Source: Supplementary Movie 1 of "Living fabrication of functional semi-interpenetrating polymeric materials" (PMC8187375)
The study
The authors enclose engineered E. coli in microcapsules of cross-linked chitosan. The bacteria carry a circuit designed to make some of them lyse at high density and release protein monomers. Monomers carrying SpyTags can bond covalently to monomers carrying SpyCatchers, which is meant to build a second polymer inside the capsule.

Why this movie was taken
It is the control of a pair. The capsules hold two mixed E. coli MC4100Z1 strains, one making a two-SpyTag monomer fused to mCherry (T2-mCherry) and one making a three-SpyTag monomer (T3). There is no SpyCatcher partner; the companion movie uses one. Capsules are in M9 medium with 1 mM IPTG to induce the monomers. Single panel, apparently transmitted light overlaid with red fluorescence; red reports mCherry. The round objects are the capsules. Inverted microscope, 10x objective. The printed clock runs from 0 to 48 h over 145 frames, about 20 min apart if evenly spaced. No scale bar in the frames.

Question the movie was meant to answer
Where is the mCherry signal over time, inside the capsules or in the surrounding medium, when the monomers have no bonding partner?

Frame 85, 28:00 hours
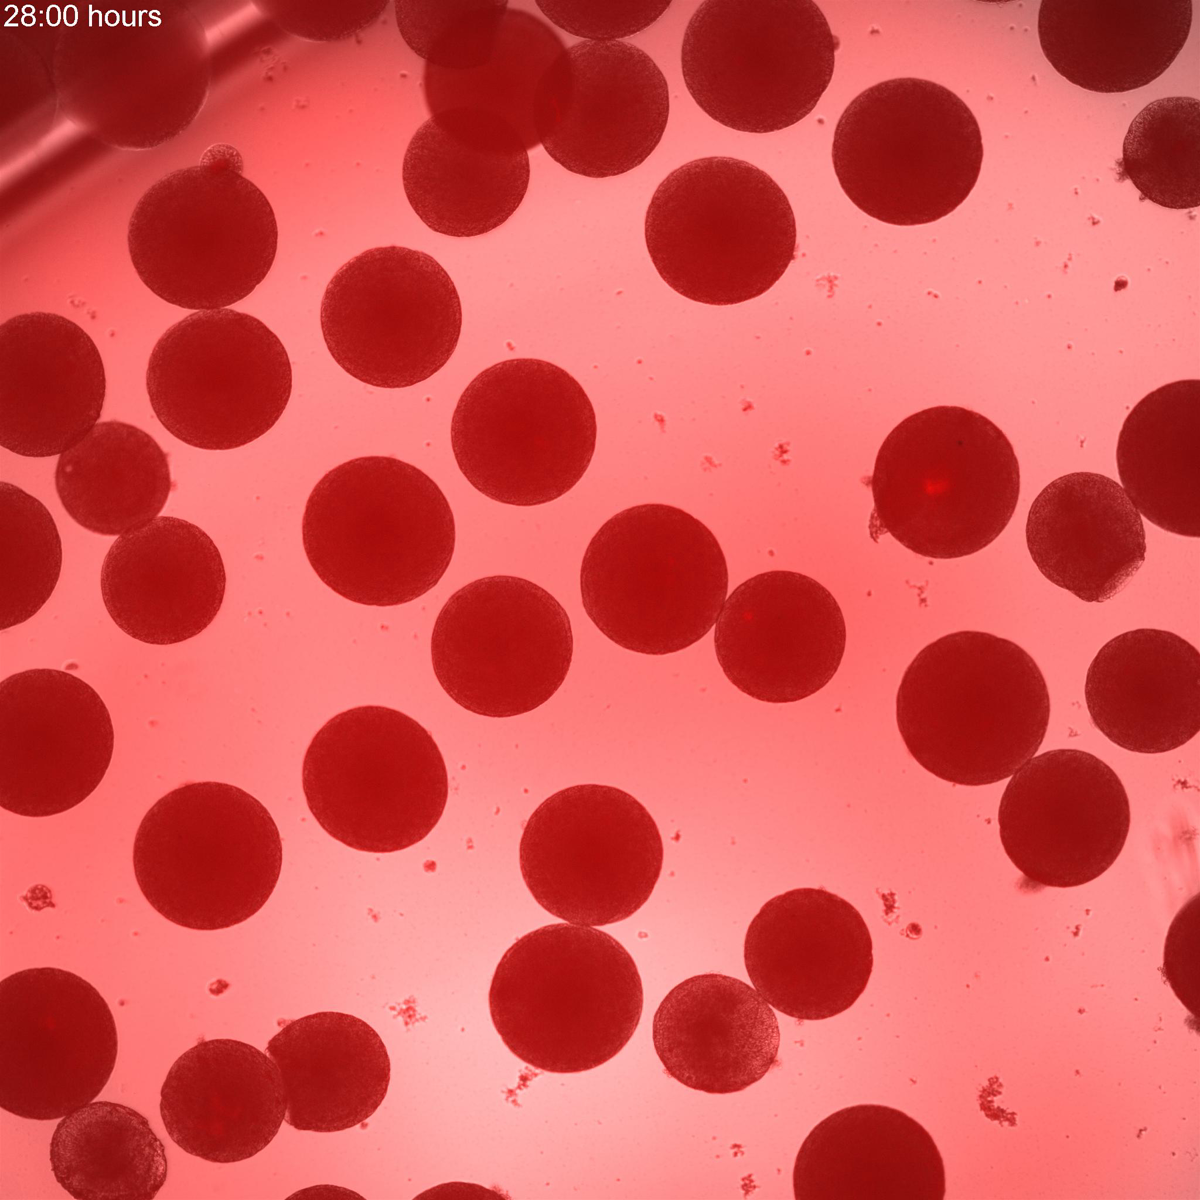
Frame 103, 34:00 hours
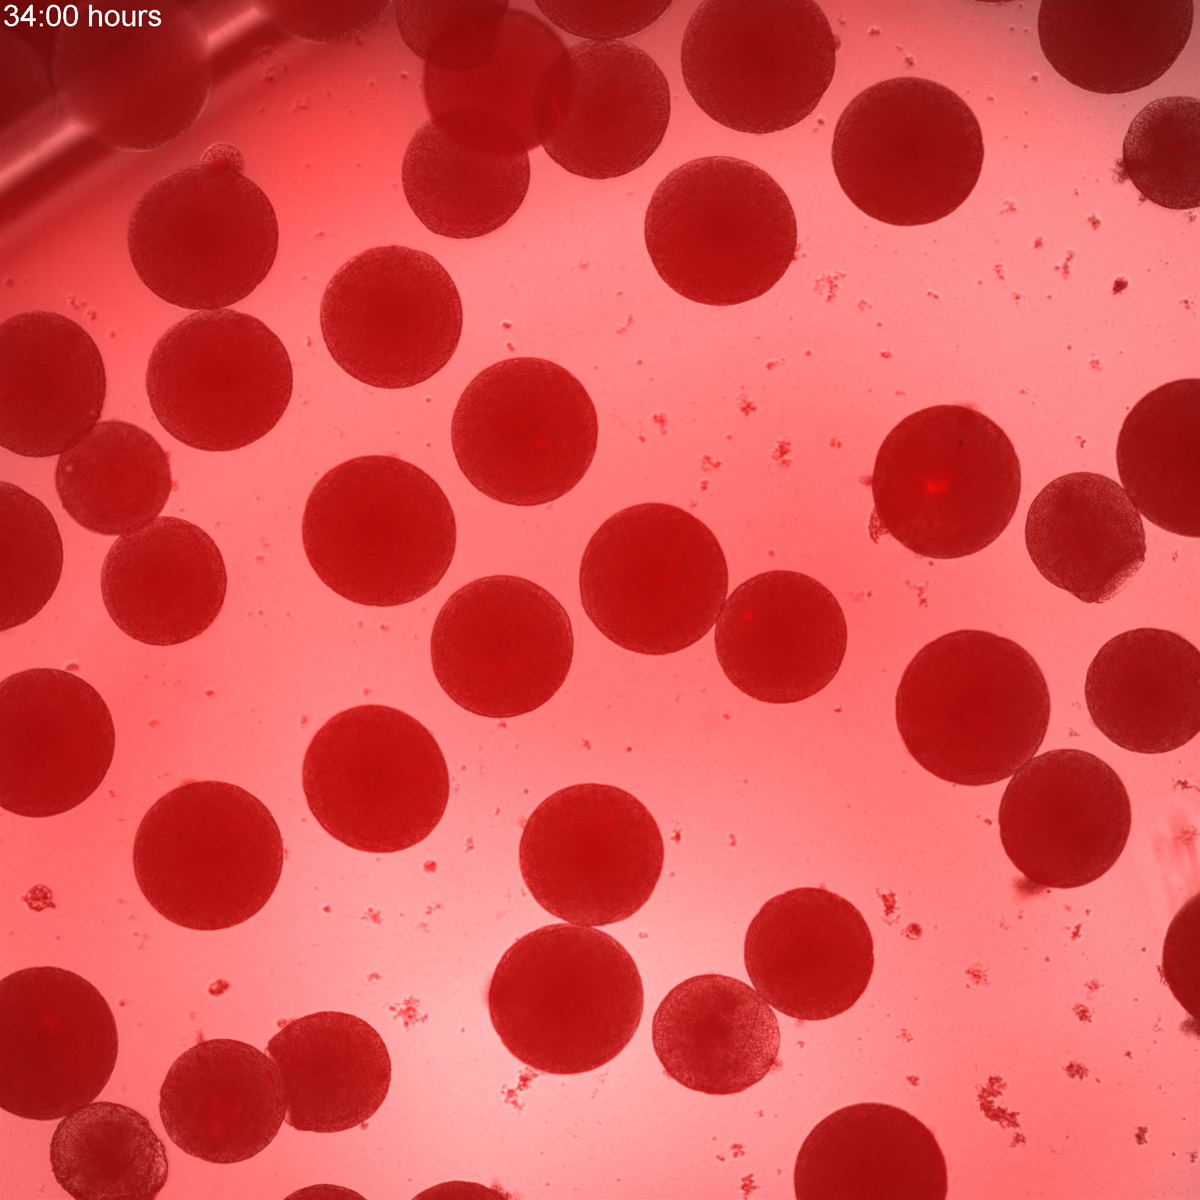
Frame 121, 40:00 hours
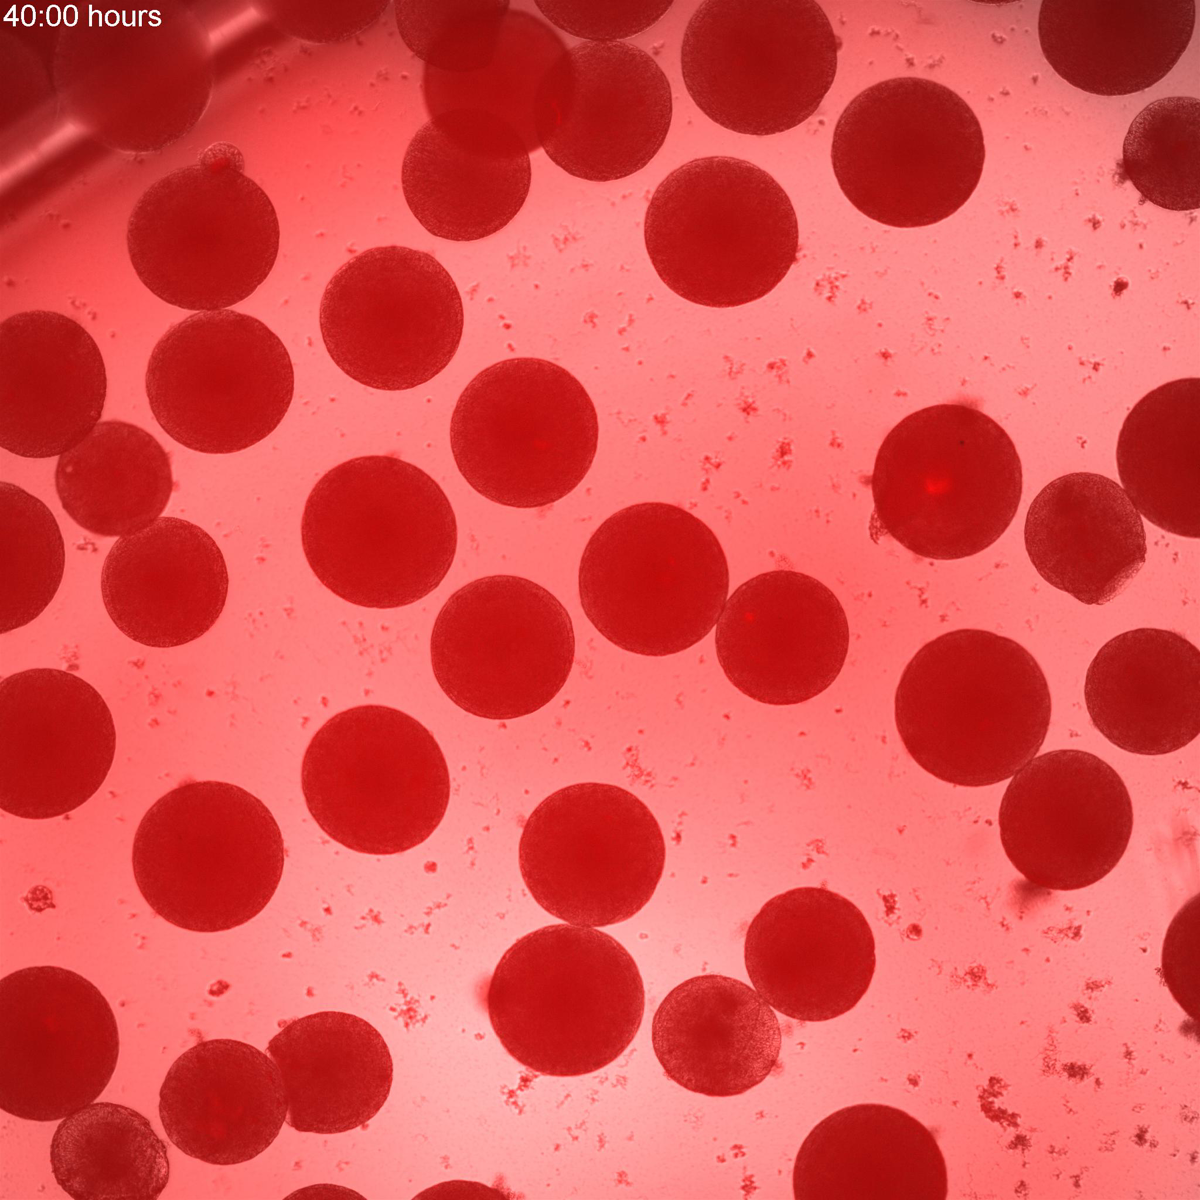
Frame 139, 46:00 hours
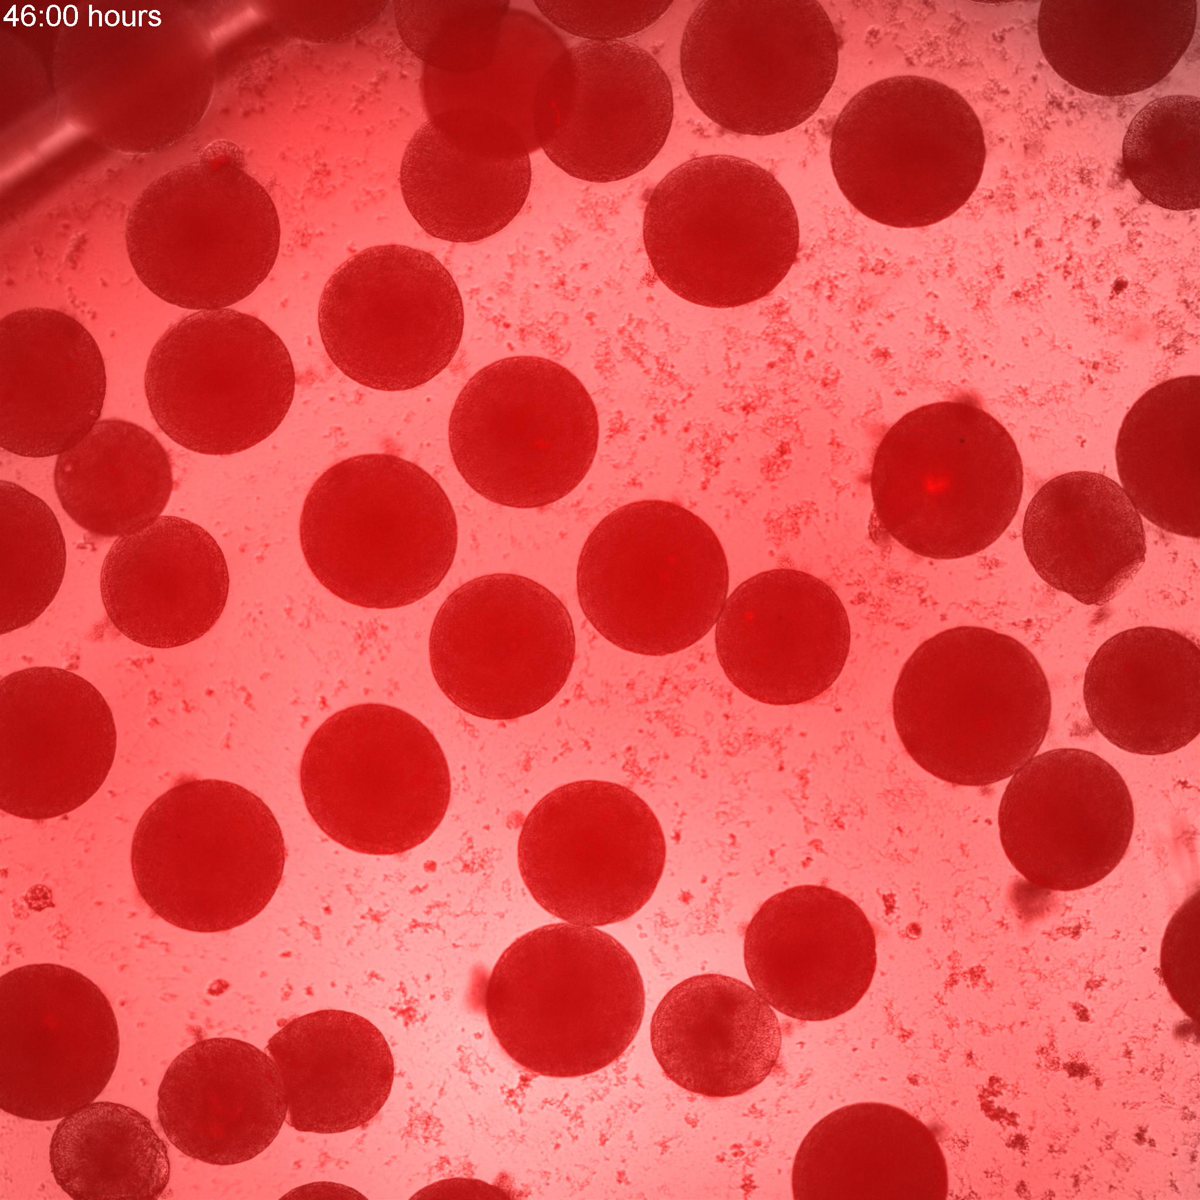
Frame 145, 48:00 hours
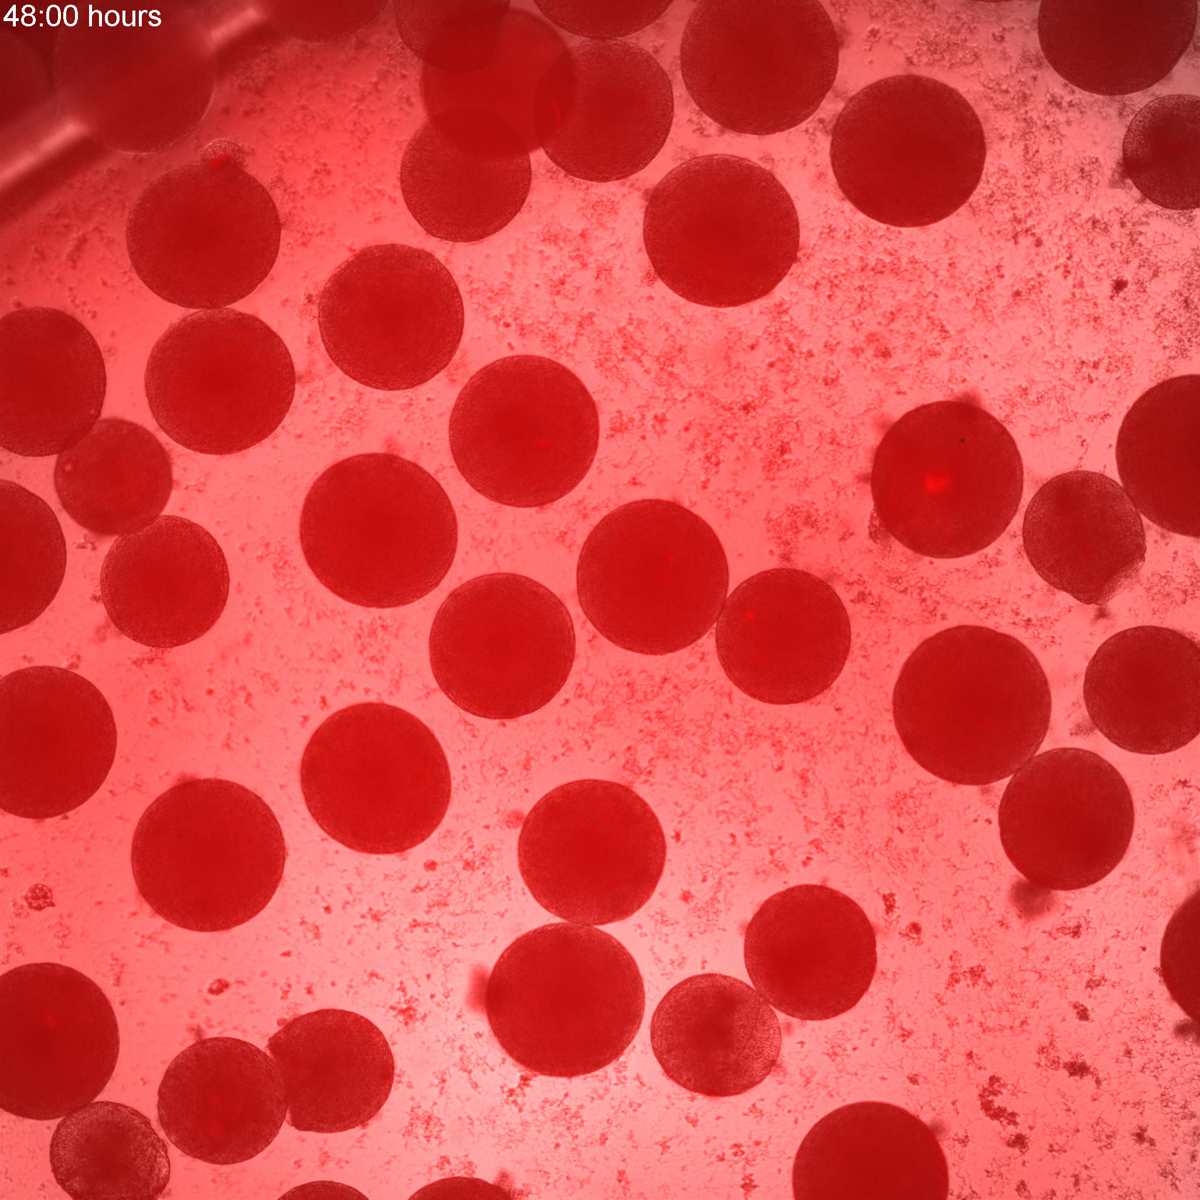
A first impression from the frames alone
Abrupt late cover of the well floor by thread-like aggregates. Frames: outside material builds slowly until about 41:20, then cover jumps within one to a few frames, and whole skeins appear at once, some blurred before they come to rest. Established: doubling cannot add this much cover in 20 min in an old minimal-medium culture. Inference: a suspended population of chains, filaments or flocs became large or sticky enough to sediment together. Possible triggers are lysis DNA, shed cationic chitosan bridging anionic cells, or a pH shift. A threshold flocculation step in this living material is not covered by the background.

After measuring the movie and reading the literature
A short pulse in steady clump build-up
In one movie, thread-like clumps outside the capsules cover the well floor at a compounding rate for many hours, and near 42 hours the rate roughly doubles for two frames, then falls back; at least one clump seems to be seen moving in, but the cause is untested.

What counts against the claim comes first. Blurred shadows become commoner in the same frames as the pulse, but they do not mark where clumps land: only 1 of 38 large new patches at frame 127 and 2 of 32 at frame 128 had a shadow there one frame earlier, no more than chance. Settling therefore rests on timing, lasting new cover and one skein that looks streaked at frame 129 and sharp and displaced at frame 130. No focal series, stain or replicate well exists.

The pulse itself is real. Floor cover rises from 4.9% to 7.0% in two frames near 42 h, about twice the usual rate, at three thresholds. Image shift, capsule sharpness, capsule movement and contrast of old debris do not explain it. All four quadrants gain, but only 22 of 46 floor tiles exceed their recent rises.

It is not an abrupt change from a slow background. Cover had been doubling every 3.3-3.7 h. The rate drops back at frame 129, and final cover, 14.0%, lies below the 17.1% extrapolated from before the pulse. A similarly widespread rise, 24 of 46 tiles, comes at frame 140. So the pulse is one strong episode in an uneven, compounding build-up.

The best reading is that loose clumps, probably escaped and growing bacteria, arrive from the liquid in batches. New cover is greatest far from capsules, and capsules in view lose no unusual amount of rim material (1-2 of 24), so local shedding is unlikely. A mat or cloud from outside the field is possible. Growth in place cannot give +23% in 20 min, and most new area was away from old debris. Collective flocculation is not excluded: the spread over all quadrants in two frames favours it, the quick return and the recurrence speak against it. DNA, chitosan and pH are untested.

The companion movie has no late step (0 of 1), but only 8% of its field is usable.

In the source, Fig. 2b shows stills at 24 h, before the pulse. A reviewer saw cells or debris leaving the capsules, and the authors measured escape. The pulse was not found in what was read. Settling of aggregated E. coli in static liquid is known, and added chitosan can aggregate E. coli suddenly. What remains new is the timing of one event in one well, so interest is low.

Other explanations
1. Mat or floc cloud detached from wall, meniscus or capsules beyond the field: about 18%. For: batching. Not tested. For local capsules it came out against: only 1 of 24 capsules (f127) and 2 of 24 (f128) lost >150 dark rim pixels, as in other frames (0-3 of 24), and total rim material rose; new cover is lowest beside capsules.
2. Collective threshold flocculation (DNA, chitosan, pH): about 10%. For: all four quadrants within two frames, 21 of 46 tiles peaking then, loose texture. Against: rate returns to baseline at f129, final cover below extrapolation, and another widespread rise at f140 (24 of 46). No data on DNA, chitosan or pH.
3. Unseen fluid disturbance (plate handling, thermal convection): about 8%; capsules hardly move, but light flocs could.
4. Growth in place: about 2% for the step (+23% in 20 min; 0.71-0.79% new area away from old debris against 0.41-0.44% near). It may feed the slow trend.
5. Focus, stage or scaling: about 2%.

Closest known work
Nearest: PMC5056481 (opened, passages): E. coli autoaggregation by Ag43 leads to flocculation and settling in static liquid. Same outcome; it concerns motility and AI-2, with no capsules. Left as new: only the timing of one uneven pulse in a capsule culture.
PMC8187375 (source, opened, passages): same movie; escape noted and quantified, no pulse found.
PMC9256712 (opened, passages): MC4100Z1/ePop in polymeric capsules, escape ~0.2%; no settling in passages read.
PMC6164843 (opened, passages): low-dose chitosan aggregates E. coli, 'sudden bumps' in OD at a specific ratio; chitosan was added, not shed.
PMC10382557 (opened, passages): P. aeruginosa aggregates grow by collisions and clonal growth and are measured on the capillary floor; other species.
PMC12325786 (abstract only, not opened): E. coli typically does not flocculate by itself.

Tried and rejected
Optical or stage artefact: rejected. Threshold choice: step holds at three. Lasting change of regime: rejected. Shadow-to-patch match in place: failed, 1 of 38 and 2 of 32. Tuft loss from capsules in view: not found. My earlier statement that the lower left barely moves holds for f127 only; it rises at f128. Companion cover with a per-frame mask dropped because capsules move. The first shadow script printed nothing, rerun in a check.

